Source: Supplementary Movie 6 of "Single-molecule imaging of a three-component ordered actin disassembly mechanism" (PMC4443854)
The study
The authors use multi-wavelength TIRF microscopy of purified proteins, with no cells, to test what mammalian Cofilin-1 (Cof1), Coronin-1B (Cor1B) and AIP1 do to single actin filaments, alone and in combination.

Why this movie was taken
It is a two-colour assay that separates old from new polymer. Filaments of far-red labelled rabbit muscle actin (red; Alexa647 in the caption, DY647 in the text) were assembled first and tethered to the coverslip by biotin-streptavidin. The solution was then replaced with Oregon Green actin monomers (green, 1 µM actin), profilin and the test proteins, which are unlabelled. Green therefore marks polymer added after flow-in. The file opens with a title card reading "Cof1"; other conditions probably follow in turn, but their order is not confirmed. Conditions in the paper: 250 nM Cof1; 250 nM Cof1 + 25 nM Cor1B; 100 nM Cof1 + 10 nM AIP1; 75 nM Cof1 + 7.5 nM each of AIP1 and Cor1B. Filaments were monitored for 300 s in this assay; frame interval and scale are not given.

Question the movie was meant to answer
In each condition, do filaments break, and is new actin added at the original barbed ends and at any barbed ends made by breakage?

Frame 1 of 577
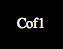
The system is the actin filament, a polar polymer that grows mainly at its barbed end, together with the proteins that take it apart. Purified filaments carrying the far-red label have been assembled and tethered by biotin-streptavidin; Oregon Green monomers with profilin then report any polymer added after flow-in. Profilin-bound monomers add to barbed ends but hardly at all to pointed ends, so new polymer marks ends that are open for growth.

From other work, filaments age as their subunits hydrolyse ATP and release phosphate, and Cofilin binds these ADP-rich regions cooperatively, twists the filament and tends to break it near boundaries between decorated and bare segments. Coronin can influence Cofilin loading, and AIP1 can speed the breakage of decorated filaments. Each break makes one new pointed end and one new barbed end. That barbed end could regrow, or could stay silent if something blocks it or if its terminal subunits accept monomers poorly. The experiment therefore asks about breakage and regrowth separately, comparing original ends with new ones.

The state of the filaments cannot yet be judged: this frame is only the title card "Cof1". It announces the Cofilin-1 condition, probably the 250 nM one, without Coronin or AIP1.

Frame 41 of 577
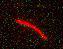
The first filament in the Cofilin-1 condition is still a single, unbroken polymer. Its far-red label runs along its whole length without a clear gap, so no severing is visible yet. Its gentle bend is within what thermal bending and surface tethers normally produce, and cannot be read as Cofilin softening the filament.

Neither end carries a convincing Oregon Green extension. A small bright spot near one end and a faint patch just beyond it are no stronger than the background speckle, so the barbed end cannot be identified. From other work, a free barbed end in 1 µM actin adds roughly ten subunits per second, enough to extend visibly within tens of seconds. The filament is therefore probably being seen soon after flow-in, although slow or blocked growth would look the same. Cofilin is unlabelled, so it may already be binding the older, ADP-rich subunits without any visible sign. This intact filament is the reference for later breaks and regrowth.

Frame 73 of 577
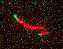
Cofilin-1 has probably severed this filament, and both the original barbed end and the newly made one appear to be growing. Oregon Green actin now extends from the end away from the break, identifying it as the original barbed end; a weak hint came first, then a clear cap. The opposite end must therefore be the pointed end.

Near that pointed end the filament first developed a sharp kink, then its longer part swung away, leaving a short tethered fragment. So tight an angle in stiff actin suggests the break came at or soon after kinking, with the pieces still touching, although the remaining gap is narrow and dim. A pale spot appeared at the kink before separation and is now a small Oregon Green patch on the short fragment, where polarity predicts its new barbed end. The longer piece's new pointed end shows none. Cofilin-1 alone therefore probably leaves the new barbed end able to elongate, but the patch is small and needs to lengthen to confirm this.

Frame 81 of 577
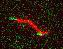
Cofilin-1 has cut this filament near its pointed end, and the gap that was uncertain before is now confirmed. The longer piece swung clear of the short tethered fragment, leaving a dark space. It now lies back against the fragment, but that is probably thermal swinging of a loosely held piece, not annealing.

The short fragment's Oregon Green patch persists, stays on its barbed-end side, and becomes brighter and somewhat longer. This strengthens the reading that the barbed end made by severing is open and accepts monomers. The original barbed end also keeps its extension, which has lengthened slightly.

A second cut has probably followed in the middle of the longer piece. The filament bent there, then its two halves stepped sideways and overlapped, which an intact stiff polymer could hardly do. They now meet at an angle. A faint Oregon Green spot appeared briefly on the predicted new barbed end, too weak to call growth yet.

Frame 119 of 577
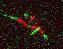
Cofilin-1 is now breaking the filament repeatedly, and the barbed ends it makes are elongating. The probable mid-filament cut is confirmed: the two halves parted, and the downstream piece swung nearly upright on its tether with an Oregon Green cap on its predicted barbed end. That cap then lengthened, so the earlier faint spot was probably the start of real growth.

Next, this capped piece split again. A small fragment kept the new polymer, while the rest, at first without a cap, settled in line with the upstream piece and later appears to break once more. A faint spot now sits at its probable new barbed end, too weak to call growth.

Meanwhile the original barbed end grew steadily into a long extension, and the first cut's patch became a distinct strand. The short fragment then swung round, its far-red part passing to the other side of its new polymer, and a second Oregon Green patch appeared beyond the original pointed end. That patch advances steadily, at about the pace of the barbed-end strands, so a reversed piece growing at its barbed end explains it better than pointed-end growth. Breaks remain confined to the older polymer, consistent with Cofilin favouring ADP-rich subunits, though the dim new segments could hide cuts.

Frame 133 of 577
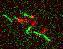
Cofilin-1 now appears to be breaking newly added polymer as well as old, while another barbed end made by severing elongates. The original barbed-end extension first bent sharply near its junction with the far-red segment. Most of it then separated and turned, leaving a short Oregon Green stub across a gap. Breaks are therefore no longer confined to older polymer, as I noted before. The new subunits have probably aged enough to bind Cofilin, although one view of the gap cannot exclude a dim connection.

The faint spot on the middle piece was real growth: it became a patch and then a strand on the predicted barbed-end side. The small upper fragment also keeps its Oregon Green extension.

Near the original pointed end, the two Oregon Green strands lengthened and now line up, while the far-red fragment lies to one side. A further cut and pivoting could explain this, but overlap and annealing cannot be told apart, so pointed-end growth remains unproven.

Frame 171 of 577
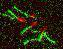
Cofilin-1 is now repeatedly cutting the newly added polymer, and the stubs left behind are growing again. At the original barbed end, the gap I was unsure about is confirmed: the detached strand lies beside the stub, which has extended past it as a second Oregon Green strand. A barbed end made by cutting the newer actin can therefore elongate too.

Near the original pointed end, the lined-up strands stayed together briefly, then abruptly parted. The longer part swung aside, leaving a short stub by the far-red fragment. The swung strand then kinked, and probably broke again, while the stub lengthened, though nearby pieces may overlap it. Strands on the middle and upper fragments also lengthened.

Severing is thus probably multiplying growing ends, with Cofilin cutting new subunits once they have aged. The strand beyond the pointed end keeps lengthening, about as fast as the strand on the middle fragment. Pointed ends add profilin-actin hardly at all, so this is more likely the barbed end of a piece that pivoted, although sliding cannot be excluded.

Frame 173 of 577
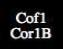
The Cofilin-1 run ends with one parent filament turned into several separate pieces of old polymer, most bearing Oregon Green strands. In its last view those strands persist with no further clear break, and the middle old fragment looks fainter, which one noisy view cannot distinguish from flicker, bleaching or movement away from the surface. Cofilin-1 alone therefore leaves at least some severed barbed ends able to elongate, as well as the original one. Without a Cofilin-free control here, photodamage could also have contributed some breaks.

The card now announces Cofilin-1 with Coronin-1B, probably 250 nM and 25 nM. If Cofilin is indeed unchanged, differences would point to Coronin. From other work, Coronin-1B can shield newly assembled ATP- or ADP-Pi-rich actin from Cofilin, while coronins can promote Cofilin loading on older filaments. The tests are whether old polymer breaks sooner, whether new polymer is spared, and whether severed barbed ends still regrow. No filament is visible yet.

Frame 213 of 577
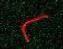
In the Cofilin-1 plus Coronin-1B condition, the first filament still appears to be one polymer, with the far-red label running through it without a clear gap. No severing has been seen yet.

The filament turns through roughly a right angle near its middle, a tighter curve than the first Cofilin-1 filament had at its start. Surface tethers may have trapped it in this shape during attachment. From other work, Cofilin makes filaments several-fold more flexible, so decoration could also contribute, but one view without a scale or visible Cofilin cannot separate these. The bend matters because stored bending strain can favour breakage, and tight kinks came with breaks in the Cofilin-1 run.

Both tips look slightly paler, but neither carries a distinct Oregon Green extension, so the barbed end cannot be assigned. The filament is probably being seen soon after flow-in and serves as the starting reference for this condition; it cannot yet show what Coronin adds.

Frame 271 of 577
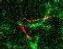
Cofilin-1 with Coronin-1B has severed this filament at its bend, and the new barbed end is probably growing. Oregon Green actin first extended steadily from the upper arm's free tip, marking the original barbed end and making the lower tip the pointed end. The far-red polymer then parted at the bend, and both arms straightened. That fits release of stored bending strain, which probably helped Cofilin break the filament there.

An Oregon Green patch appeared within a few frames of the parting, on the lower piece's tip where polarity predicts the new barbed end. It lasts for the rest of the interval, so it is no flicker, but it is still too small to confirm elongation. The upper arm's far-red label has thinned at one place, a possible second cut, although its parts stay in line.

A bright Oregon Green strand now lies between the arms. It came in gradually: a filament from beyond crossed the upper arm's tip, and its own tip then advanced toward the break. The original extension still runs straight outward, so this is most likely a separate filament rather than the broken extension. The signal beyond the pointed end likewise need not be growth. Without matched timing, faster severing with Coronin cannot be claimed.

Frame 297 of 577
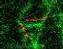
Cofilin-1 with Coronin-1B leaves the bend cut open, and polymer is probably growing from the new barbed end. The Oregon Green patch on the lower piece's tip persists and brightens. From midway through this interval a strand runs from it past the upper arm. This strand appears almost at full length, so it may have grown out of view above the surface and then settled, or it may be a separate filament that landed; the lasting patch before it favours growth without proving it.

The bright strand between the arms reaches almost to the break and then stops advancing. At its other end it joins the filament that crosses the upper arm's tip, so it is most likely a neighbour and not a product of this cut. The original extension still runs outward from that tip, so the original barbed end remains elongated.

A second cut in the upper arm stays unproven: the far-red label is thin at one place but never disappears there, partly returns late on, and the pieces do not separate. Both arms look patchier where new polymer overlaps them, so neither shows clear loss of old polymer.

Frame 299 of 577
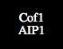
The Cofilin-1 plus Coronin-1B run ends with the filament cut at its bend and its two arms still apart. In the last view the upper arm again shows a gap in its far-red label, but the pieces stay in line, so a second cut remains only possible. The neighbouring Oregon Green filament still lies between the arms, and the original barbed end keeps its extension running outward from the upper arm's tip. Growth from the severed barbed end stays probable rather than proven.

The card announces Cofilin-1 with AIP1, probably 100 nM and 10 nM. Because Cofilin is lower than before, equal or stronger severing would suggest a contribution from AIP1. In other work, AIP1 speeds breakage of Cofilin-decorated actin, and high concentrations of AIP1 and Cofilin together suppress barbed-end growth even without coronin (PMC10638096). General capping should silence original and new barbed ends alike; silence only at new ends would point to their being left in an altered state, for example Cofilin-bound. No filament is visible yet.

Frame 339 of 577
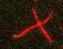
In the Cofilin-1 plus AIP1 condition, two old filaments cross, and most of their length is still intact. The steeper one carries far-red label from end to end without a clear break. The crossing is brighter, as expected where the label of two filaments adds up, so it need not be a joint or a bundle.

The other filament bends gently as it reaches the crossing, and its shorter arm continues beyond after a narrow dim stretch. Cofilin and AIP1 may already have cut it there, but the arm has not moved away, and uneven labelling would look the same in one view.

A pale spot sits at the far tip of the longer arm, and the shorter arm's tip is slightly pale too. Neither is a distinct Oregon Green extension, so the barbed ends cannot be assigned, nor can capping by AIP1 be inferred this early. Because the filaments overlap, later growth near the crossing will be hard to assign to one of them.

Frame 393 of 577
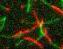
Cofilin-1 with AIP1 is cutting both old filaments near their crossing, and at least one new barbed end is elongating. Oregon Green extensions grew first from the longer arm's free tip and the steeper filament's lower tip, marking the original barbed ends. The shorter arm kept label through the crossing at first, so the dim stretch I noted was not yet a break. It then abruptly became shorter and brighter, as if parts of it overlapped, and pivoted upright, so it had been cut by then; later it lost most of its far-red label.

Polarity places that fragment's new barbed end at the crossing. An Oregon Green patch appeared there soon after the pivot, then lengthened steadily into a curved strand roughly in line with the pivoted fragment. The steeper filament parted just below the crossing only later, so its new end probably did not start this strand, though it could now contribute. The longer arm has also become patchy and stepped, probably another cut.

Growth at original and new ends argues against complete capping by AIP1 here, though brief or partial capping remains possible. Other far-red pieces and Oregon Green strands arrive abruptly, probably drifting fragments, so new signal nearby need not be local growth.

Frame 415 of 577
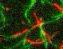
Cofilin-1 with AIP1 has now cut the longer arm too, and barbed ends made near the crossing keep elongating. The outer piece of that arm stays separated from the crossing-side piece by a lasting gap, so the cut I suspected is confirmed. Polarity puts the new barbed end on the crossing-side piece. A faint Oregon Green strand now leads away from the gap, fitting growth there, but it meets other new polymer, so its origin is only probable.

The curved strand below the crossing became straighter, then reached past the steeper filament's break. It repeatedly looks forked, so a second strand may be growing from that filament's upper piece, whose new barbed end faces the same way.

Sustained elongation further weakens complete capping by AIP1. A long strand above also advances toward the crossing, but growth and sliding look alike, and the loose far-red fragment below still swings.

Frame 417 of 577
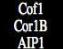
The Cofilin-1 plus AIP1 run ends with both parent filaments broken into several pieces and Oregon Green polymer still present at the crossing. In the last view the outer piece of the longer arm has itself parted into two offset fragments, probably another cut, though seen only once. The far-red polymer above the crossing dims abruptly; it may be losing polymer, but moving away from the surface would look the same. Overall, severing with AIP1 leaves at least one new barbed end able to grow, despite the lower Cofilin.

The card announces Cofilin-1, Coronin-1B and AIP1 together, probably 75 nM Cofilin with 7.5 nM of each partner. In other work, these three dismantle filaments even in monomer concentrations that favour assembly. Extensive cutting at this low Cofilin dose would suggest cooperation. Whether the severed barbed ends then regrow or stay silent will separate severing alone from severing with blocked ends. No filament is visible yet.

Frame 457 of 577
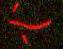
In the condition with all three proteins, the long far-red filament is still one polymer, and severing is not yet visible. Its label runs through a shallow curve without a clear gap, and a curve this gentle needs only thermal bending held by tethers. Two short far-red pieces lie on either side of it. They may be filaments that were short from the start, pieces sheared during flow-in, or products of cutting before this view. They point in different directions and show no link to the long filament, so they cannot be counted as its fragments.

The long filament's more upturned tip is slightly pale, but no end carries a distinct Oregon Green extension, so its polarity is unknown. Little time for growth, or ends that are slow or blocked, would look alike. Growth at an original end is the needed internal control: if it elongates while severed ends stay bare, the block is specific to ends made by cutting.

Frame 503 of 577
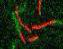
With all three proteins, both old filaments have now been severed at their bends, while their original barbed ends elongate. The lower short piece I treated as separate was probably the visible part of a longer, loosely held filament, which settled into a tight U. Its two limbs looked separate for a moment while it settled, so two pieces that joined end to end are also possible. Oregon Green actin then grew from its upper-left tip, first as a faint patch and later as a long strand, marking the original barbed end. The smooth bend then kinked and opened into a gap that persists.

Polarity puts the new barbed end on the right-hand fragment, facing the gap, yet neither end of that fragment carries a distinct Oregon Green strand while the original end lengthens nearby. This hints at a block specific to severed ends.

The long filament bent more steeply, extended from its right tip, and only now has parted, its left arm shifting away. The new barbed end should lie on that arm; its pale tip is too recent to judge. Cooperative cutting is plausible, but bending strain may have helped.

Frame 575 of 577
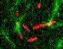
Cofilin-1, Coronin-1B and AIP1 are now dismantling the old filaments, mostly from their pointed-end sides, while barbed ends made by severing old polymer stay bare. The U filament's left piece lost about two thirds of its far-red label: the end at the gap, its new pointed end, drew back step by step to about half the piece's length, while the end bearing new polymer stayed put. The long filament's left arm kinked, its upper part separated and shrank to a dot, and the remainder then shortened from its outer, pointed-end side. The filament entering from above, of unknown polarity, also shortened to a dot.

The right-hand U fragment kept essentially all its label and the right arm more than nine-tenths, so uniform bleaching cannot explain these losses. Pointed-end subunit loss or small successive cuts could; from other work, AIP1 with Cofilin may speed pointed-end depolymerization (PMC10638096). The right arm's new pointed end held, so not every end behaves alike.

The left arm's bend end and the right-hand U fragment still carry no Oregon Green strand, while the right arm's original barbed end keeps its extension. This strengthens the case for a block at severed ends. The U filament's long extension broke and swung away; its stub kept its length for a long while, then brightened only after a strand from above had reached it, so overlap is likelier than growth. A strand from above also overlaps the right arm.

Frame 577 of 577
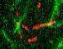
The run with all three proteins ends with both old filaments in separate pieces and their severed barbed ends still without clear growth. The left arm's remnant at the bend and the right-hand U fragment carry no distinct Oregon Green strand, while the new polymer at the U filament's stub and at the right arm persists. The U filament's left piece ends with about a third of its far-red label, a loss that built up steadily and so is real disassembly or cutting, not flicker. An orange cast along the right arm in the last view alone is too brief to read as side growth.

Across the movie, Cofilin alone left severed ends able to elongate, as probably did Cofilin with Coronin or with AIP1. Only all three together left most of them bare. Ends left Cofilin-bound or AIP1-capped could explain that, and unlabelled proteins cannot tell them apart here. In this study's Supplementary Movie 8, with labelled AIP1 and Cofilin plus Coronin, AIP1 sits on a severed barbed end that does not visibly extend while the original end grows, so AIP1-bound ends are plausible. With few filaments and no matched clock, this contrast is suggestive, and relative severing rates remain untested.

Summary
Actin filaments grow mainly at barbed ends, and each cut creates one new barbed and one new pointed end. Far-red label marks old polymer and Oregon Green marks polymer added after flow-in. Frame numbers serve as times because the frame interval is unknown; original ends advance two to three times farther per frame in the later runs than with Cofilin-1 alone, so frame counts cannot be compared between conditions.

With Cofilin-1 alone, an intact filament (frame 41) kinked, was visibly cut by frames 69–81, then cut repeatedly. Original and severed barbed ends elongated, and newer polymer was also cut (frames 133–171). With Coronin-1B added, the filament parted at its bend by about frame 250. With Cofilin-1 and AIP1, two crossing filaments were cut, and new polymer lengthened from the crossing (frames 350–415).

With all three proteins, two filaments parted at their bends by frame 503. Old polymer was then lost, mainly from pointed-end sides, and some pieces shrank to dots by frame 575. Original barbed ends grew, but severed ends in old polymer stayed without clear Oregon Green strands through frame 577. From other work, Cofilin prefers aged, ADP-rich actin; its binding is invisible here.

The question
The movie answers this partly. Filaments break in every condition, and original barbed ends grow in all of them. Severed ends clearly elongate with Cofilin-1 alone (frames 73–171). They probably do so with AIP1 (frames 350–415). With Coronin-1B a lasting patch marks the new barbed end from about frame 253 and a strand follows from about frame 281, but a filament that landed could explain the strand.

With all three proteins, severed ends of old polymer show no clear growth while original ends extend (frames 503–577), suggesting a block specific to severed ends. In the study's Supplementary Movie 8, labelled AIP1 sits on such a non-growing severed end. Few filaments, overlapping new polymer and no Cofilin-free control limit this. Severing rates cannot be compared, nor can a lasting block be separated from slow growth.

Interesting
1. Breaks often coincide with bends or kinks (frames 50–73, 250, 488–503). Stored strain may help Cofilin cut, or kinks may be cuts already made. Coincidence is fairly sure, cause is not. Test: hold filaments at set curvatures with labelled Cofilin, and include Cofilin-free and low-light controls.

2. With Cofilin-1 alone, a stub left by a cut in newer polymer regrew (frame 171). With all three proteins, a similar stub kept its length over frames 533–557 and brightened only after another strand had reached it (frames 561–575). Whether cuts in newer actin are also blocked is open, and confidence is low. Test: cut ADP-Pi and ADP segments with a laser in the same protein mix, and follow regrowth with labelled Cofilin and AIP1.

3. With all three proteins, one severed piece drew back from its new pointed end to about half its length and lost about two thirds of its old label (frames 524–575), while a neighbouring fragment kept all of its own. Bleaching is excluded as the main cause; pointed-end depolymerisation or small successive cuts could explain it. The loss is sure, the mechanism is not. Test: track end positions at high frame rate on densely tethered filaments.

